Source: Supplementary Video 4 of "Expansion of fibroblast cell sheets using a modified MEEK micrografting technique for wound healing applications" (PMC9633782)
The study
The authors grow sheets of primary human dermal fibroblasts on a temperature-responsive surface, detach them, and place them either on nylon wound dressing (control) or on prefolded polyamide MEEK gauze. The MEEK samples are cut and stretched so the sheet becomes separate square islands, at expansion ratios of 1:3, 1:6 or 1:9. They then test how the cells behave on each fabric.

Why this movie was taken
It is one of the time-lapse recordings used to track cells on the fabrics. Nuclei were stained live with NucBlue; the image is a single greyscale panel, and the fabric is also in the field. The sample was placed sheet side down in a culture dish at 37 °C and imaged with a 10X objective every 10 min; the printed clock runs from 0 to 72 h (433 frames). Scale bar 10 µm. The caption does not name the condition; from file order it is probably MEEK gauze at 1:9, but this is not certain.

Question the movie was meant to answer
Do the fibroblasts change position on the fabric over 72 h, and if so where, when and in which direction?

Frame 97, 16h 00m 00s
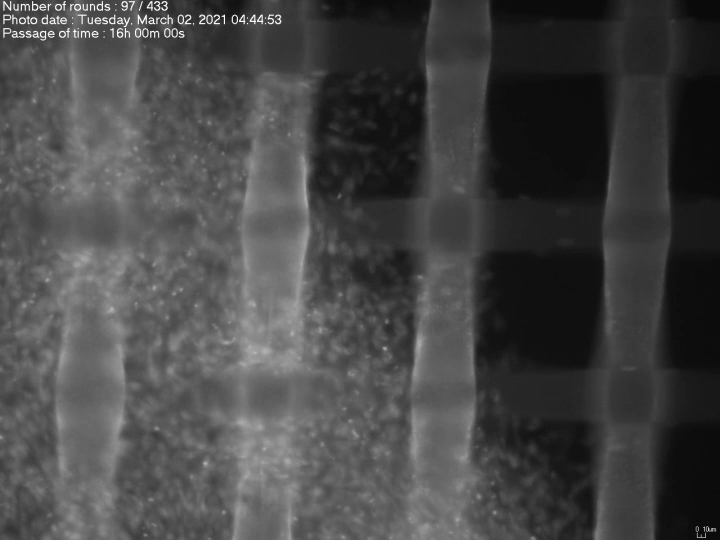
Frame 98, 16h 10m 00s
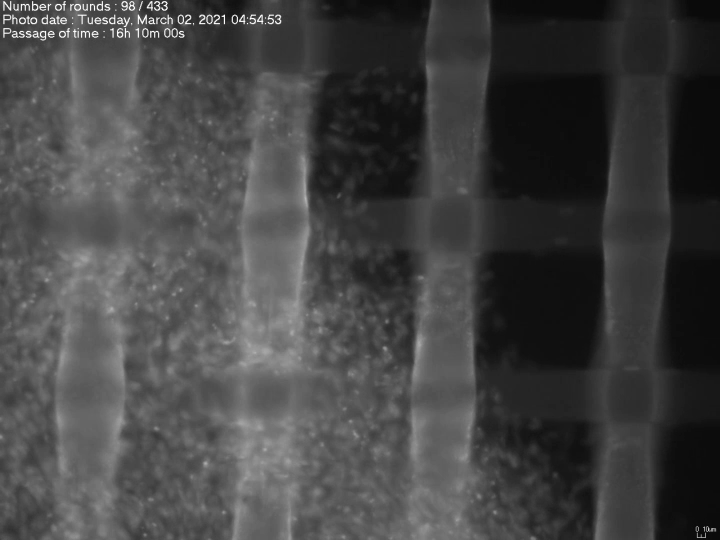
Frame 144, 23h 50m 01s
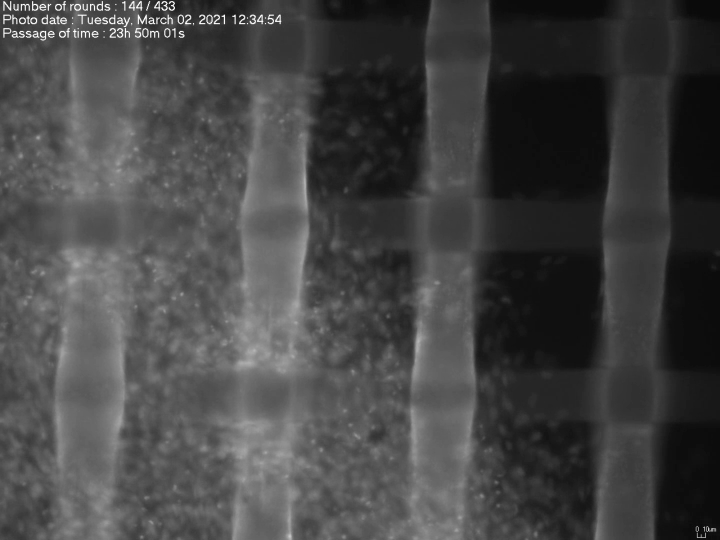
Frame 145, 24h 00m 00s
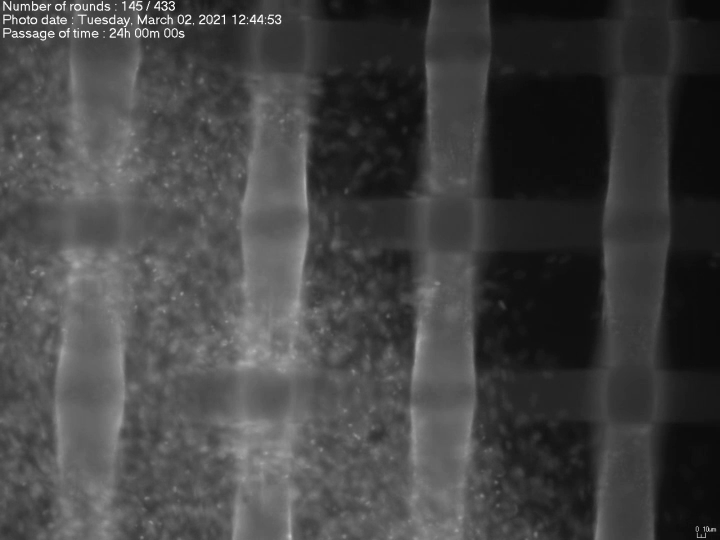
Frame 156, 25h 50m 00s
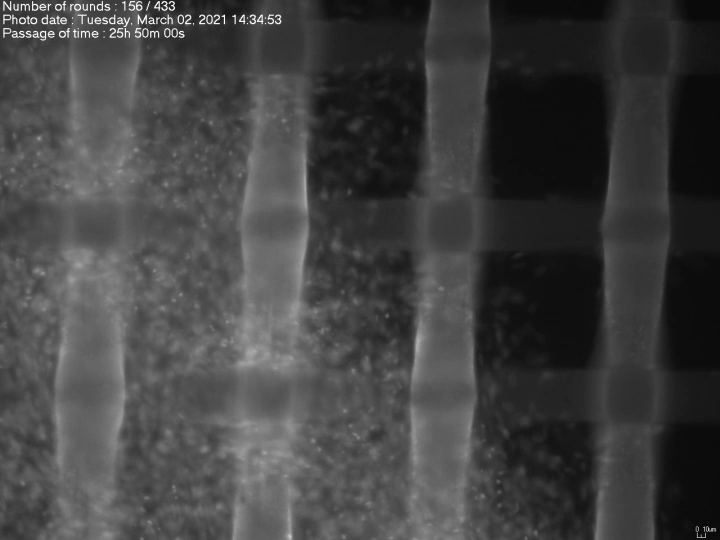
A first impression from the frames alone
A cluster of divisions at the margin about 17-22 h after placement. Seen (notes): at least seven condensed nuclei split into pairs between about 17 h and 22 h 30 min, against only a few in the first 16 h and scattered events later. Known: quiescent, contact-inhibited fibroblasts released from crowding usually need most of a day to reach mitosis. Inference: the cluster may be a partly synchronous re-entry wave started when the sheet was detached and given a free edge, while the divisions near 0, 4 h 40 min and 8 h would be cells already in late cycle. The expansion would then have an early migration phase and a later proliferation phase. Counts are small, and blurred interior nuclei hide divisions there.

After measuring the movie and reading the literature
Edge fibroblast divisions mostly happen before 29 hours
At the loose edge of one fibroblast sheet on nylon mesh, 18 of 24 clear cell divisions fell in the first 29 of 72 hours, seven of them at 17 to 22.6 hours, but the numbers are too small, and the cells too exposed to dye and light, to show a synchronised wave.

A burst of division is not established. Within the first 29 h, the events at this sheet's edge fit a steady rate (scan p 0.24-0.57). The tests that could show a wave, namely replicate sheets, EdU and a cell-cycle reporter, cannot be run on this movie.

What is seen is that edge fibroblasts divide. A nucleus condenses to a bar and splits, and two small nuclei move apart. A search of all frames, scored without times by one scorer, gave 25 clear divisions, 23 of them right of the second thread; one more at frame 3 makes 24. Of these, 6 fall before 17 h, 7 at 17-22.6 h, 5 more by 29 h, and 6 in the last 43 h. The first reader's seven are therefore right, but the busy period runs on to 29 h. Adding uncertain events changes little: 8, 9, 5 and 7.

The best-supported feature is the fall after 29 h: 18 against 6 events (p 0.0007, boundary chosen afterwards). Pasted divisions were recovered 80-95% of the time at the margin throughout, and detected nuclei stayed at 94-130. Two cautions remain: faint divisions were recovered only 15-48% of the time, and most templates came from the busy period. The six late divisions are all farther out than the located earlier ones.

Figure 5 shows that this is the nylon control, not MEEK 1:9, so the sheet was neither cut nor stretched. Cells had spent 24 h at high density and were chilled for harvest. Release from crowding, chilling and ordinary cycling are all untested as causes. For the fall, dye and light are a serious rival: Hoechst from 57 nM inhibits proliferation elsewhere (PMC11468280). Migration followed by proliferation as separate phases is not supported: divisions occur from the start, and Figure 6 shows nylon cells moving at similar speed throughout.

The MEEK movies cannot decide. They gave two divisions, at 58.0 and 59.7 h, in 1:6, and none clear in 1:9 or 1:3, but pasted divisions there were often missed in 1:6 and 1:9, and 1:3 was not calibrated.

The paper's Figures 5-7 do not time divisions. The nearest opened work has division following migration in restimulated keratinocyte sheets (PMC6131553). What is left as new is a small, unreplicated count.

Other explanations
1. Partly synchronous re-entry wave (about 20%). For: 12 of 24 events in 17-29 h, two to three times the earlier rate per nucleus. Against: not significant within 0-29 h; serum-restimulated dermal fibroblasts differ in S phase at 20-24 h and G2/M at 28-32 h (PMC3924601), later than most events here, though chilling and staining precede frame 1.
2. Dye and near-UV exposure suppress later divisions (about 40% as a contributor; overlaps the best explanation). For: Hoechst from 57 nM inhibited proliferation in PMC11468280; 433 exposures. Against: light alone had no effect there; six divisions occur after 29 h; dye dose and exposure not found in the passages read.
3. Cold synchronisation at harvest: 10 C for 30 min, 20 C for 60 min (about 10%). Untested; early divisions speak against complete synchrony.
4. Detection or visibility artefact (about 10% for the margin time course). Against: flat recall, nuclear count and sharpness. For: low recall of faint divisions, template origin, and late events seen only far out on dark background. It remains strong for any interior-versus-margin claim, so none is made.
5. Dying cells or debris (under 3%): the clear events show bar, pair, separation; persistent bright dots were rejected.

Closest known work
Nearest, opened: PMC6131553. Restimulated HaCaT sheets migrate fastest at 8-16 h and start dividing at 25-30 h. Same: migration then division in a sheet. Different: keratinocytes, serum starvation, no free edge, replicated counts.
PMC3924601 (opened): re-entry timing of serum-starved human dermal fibroblasts; same cell type, no sheet or edge.
PMC11468280 (opened): dose-dependent inhibition of proliferation by Hoechst; bears on the late fall.
PMC1779520 (abstract opening only, not opened): serum induces proliferation of quiescent dermal fibroblasts.
Left as new: only the timed count of 24 edge divisions in one detached fibroblast sheet on nylon. Four literature searches, titles and abstracts only, found no equal.

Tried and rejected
Generic transient-spot detector: dominated by debris and early movement. Weaker candidates: no added clear divisions. Absence of a wave in MEEK movies as a contrast: dropped after calibration. Interior-versus-margin rate: dropped, blurred divisions are missed. Automatic margin distance: mask unreliable. Checks gave no usable result and were replaced by 15, 21, 32, 33 and 42.

